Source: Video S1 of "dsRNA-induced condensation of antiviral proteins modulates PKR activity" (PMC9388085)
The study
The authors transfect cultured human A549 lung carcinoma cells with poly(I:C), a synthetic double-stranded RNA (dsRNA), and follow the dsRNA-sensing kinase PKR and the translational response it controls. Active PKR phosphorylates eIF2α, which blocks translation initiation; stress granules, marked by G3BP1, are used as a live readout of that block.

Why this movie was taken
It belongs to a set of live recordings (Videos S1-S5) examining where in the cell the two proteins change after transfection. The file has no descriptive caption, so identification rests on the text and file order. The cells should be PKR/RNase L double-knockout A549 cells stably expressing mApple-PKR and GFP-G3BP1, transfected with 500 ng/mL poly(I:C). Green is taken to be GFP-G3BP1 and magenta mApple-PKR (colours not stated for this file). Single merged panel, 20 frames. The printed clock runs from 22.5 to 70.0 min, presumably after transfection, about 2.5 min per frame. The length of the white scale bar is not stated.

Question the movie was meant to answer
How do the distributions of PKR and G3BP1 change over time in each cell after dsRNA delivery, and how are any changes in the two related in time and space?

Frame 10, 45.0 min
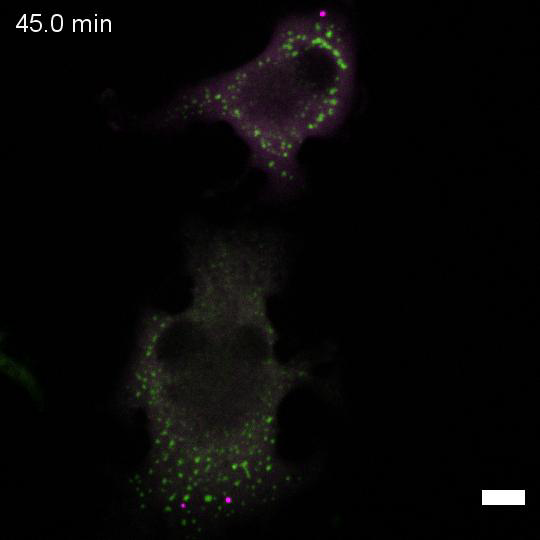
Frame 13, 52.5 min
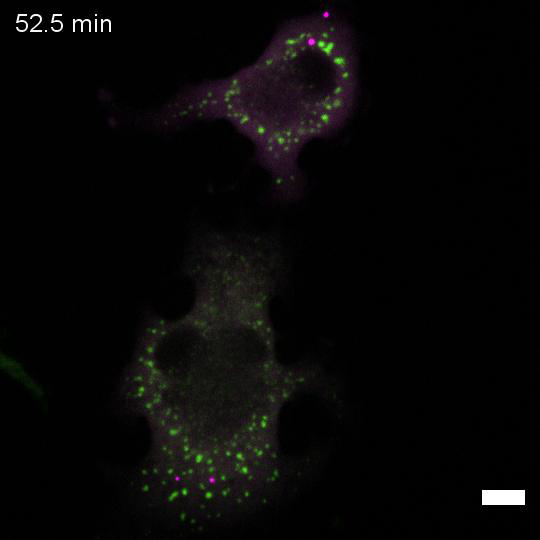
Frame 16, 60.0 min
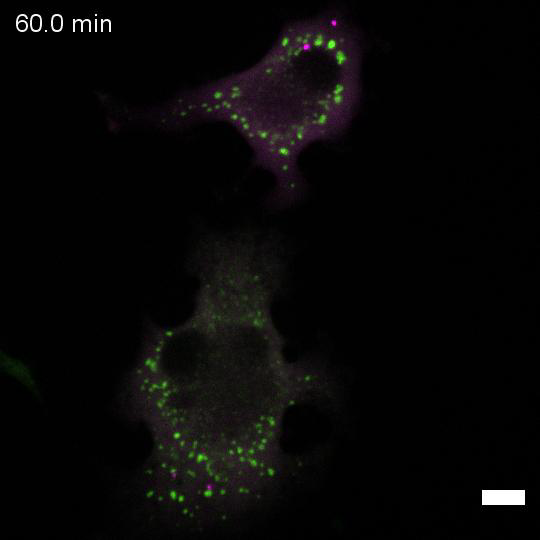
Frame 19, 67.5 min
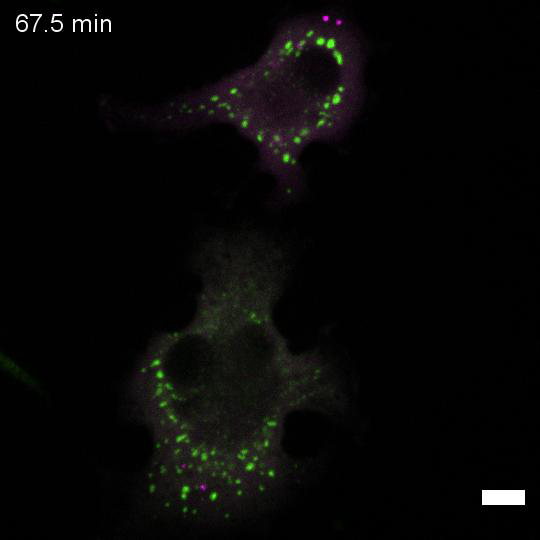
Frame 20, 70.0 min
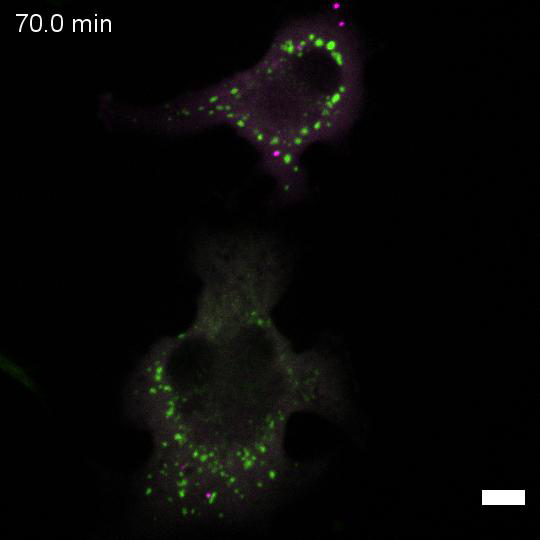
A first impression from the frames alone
The last region to form granules is the first to lose them, after the PKR foci dim. Seen: the far end gains fine granules at 42.5-45 min, keeps small dim ones to about 60 min, then has few by 67.5-70 min, the clearest lying near the nuclear region. Granules near the foci persist. The spread cell's PKR foci lose much of their signal at 57.5 min, shortly before this loss. Inference: if the block declines with distance from a source, a weakening source would let the most distant cytoplasm drop below threshold first, so one cytoplasm could hold an arrested and a recovering domain. Inward transport, fusion or focal drift in this thin end are rivals, and the order of dimming then loss comes from one cell.

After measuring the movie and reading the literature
Last-formed stress granules vanish first, far from PKR
In one cell whose stress granules spread from one end to the other, the far end filled last and emptied first, but the movie cannot tell whether those granules dissolved or moved toward the nucleus, and the source paper's Fig. 5C already plots the same order in another cell.

Two tests decide what this finding means, z-stacks and a local translation reporter, and neither exists here. Two indirect tests that could be run did not settle it.

What is seen, in one cell, is sound. Stress granules appear first at the end holding the PKR foci and last in the thin opposite end, and that last region empties first. Granule mass in the outer tip climbs from almost nothing at 40 min to a maximum at 55 min and is gone by 60 min; the zone behind it empties by 70 min; the perinuclear rim and the near end keep theirs. The drop appears at every detection threshold tried. In the one brightness bin with enough granules, 5 of 6 far granules were lost against 3 of 27 elsewhere.

Why they go is open. The tip pattern moves toward the nucleus in all 11 intervals while the near end stays put, which fits the known gathering of granules near the nucleus. Between 57.5 and 62.5 min the far end loses about half its granule mass with no recipient inside it, which suggested dissolution. But the left side of the cell gains a similar amount in those frames. Diffuse G3BP1 relative to PKR rises more in the tip than near the foci, yet the size and even the sign of the recovery depend on the reference: 77% raw, 24% and 15% with references inside the cell, -19% with the neighbouring cell. Slight local defocus of the thin end is not excluded.

The proposed trigger does poorly. The foci fade from 40 to 55 min while granules are still building, and their step down at 57.5 min coincides with the first tip loss rather than preceding it. In Video S7 granules dissolve while the first focus stays bright.

Repetition is limited to 1 of 5 movies, partly. In Video S7 round 1, lost granules lie farther from focus and nucleus; round 2 is not clean, and lost granules are also dimmer. Video S5 keeps its distal granules throughout.

The source paper already plots the order. In Fig. 5C, another cell, distance histograms spread outward by 42 min, contract to about 100 px of the focus by 51 min and are empty at 55.5 min. The authors discuss only the spreading, attribute disassembly to GADD34, and note that foci persist through it. What is left here is a second cell with that order, and the unanswered question of whether translation recovers first far from the dsRNA.

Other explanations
1. Inward transport and fusion alone, about 30%. For: 11 of 11 inward shifts, rim gain f17-20, left-side gain f15-17; microtubule-dependent gathering is established (PMC3132543). Against: tip mass vanishes within two frames, faster than the 1-5 px shifts readily explain; Fig. 5C.
2. Focal or z drift of the thin end, about 15%. For: tip fine texture in green drops to 1.34 from 1.6-1.9 before granules, and red texture, normalised, ends at 0.36-0.39 against 0.37-0.45 in f1-6, while the central region holds. Against: red texture at f16, when the tip is already empty, is an unremarkable 0.42; tip edge fixed at y 228-233; loss proceeds zone by zone.
3. Size or age rather than distance: may coexist with any of these. For: lost granules are dimmer in sm07 in five of five comparisons, three with p<0.005. Against: 5 of 6 against 3 of 27 in the one brightness-matched bin.
4. Weakening foci let the far end drop below threshold, about 10%. For: both happen at 55-60 min. Against: foci fade from f8-14 while granules build; sm07 granules dissolve with the first focus bright; the paper reports foci persisting through disassembly.
5. Compression or display artefact, under 5%: stable null in f1-6 and flat background.

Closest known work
PMC9388085 (source, opened) is nearest. Same: Fig. 5C plots distal-last-in, first-out order in 1 cell. Differs: not commented on, and there all granules then vanish. Left as new: only a second cell with the same order, plus the inward drift of its far-end granules.
PMC3132543 (review, opened by keyword): granules start small, travel along microtubules, coalesce near the nucleus, later disassemble; covers the drift without any local kinase source.
PMC9086502 (Zappa et al., opened by keyword): PKR clusters separate from G3BP1 bodies; no spatial order of granule loss in the passages read.
PMC3216988 (abstract opening only): small granules coalesce near the nucleus before dispersal.
Eight searches of titles and abstracts found no paper on distance-ordered granule loss from a PKR focus.

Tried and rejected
- Dissolution shown by G/R recovery: withdrawn; -19% to 77% depending on reference. The neighbouring cell is itself full of granules, so it is not a clean reference either.
- No recipient for the lost mass: withdrawn; the left side gains enough.
- Focal dimming as trigger: foci fade earlier, and sm07 loses granules with its first focus bright.
- Whole-frame defocus or bleaching: near-end mass holds.
- Tracking speed: mean follows the assumed drift (0.37, 1.88, -1.31 px/frame for 0, +2, -2), so not used; near and upper granules follow it too.
- Multi-frame correlation in the tip: weak (peaks 0.08-0.21) and inconsistent at longer lags.
- sm07 half-fall times: no clean order. Its per-granule test is significant for distance to the nearest focus in 2 of 5 comparisons, for distance to the nucleus in 2 of 5, with an imperfect nucleus mask.

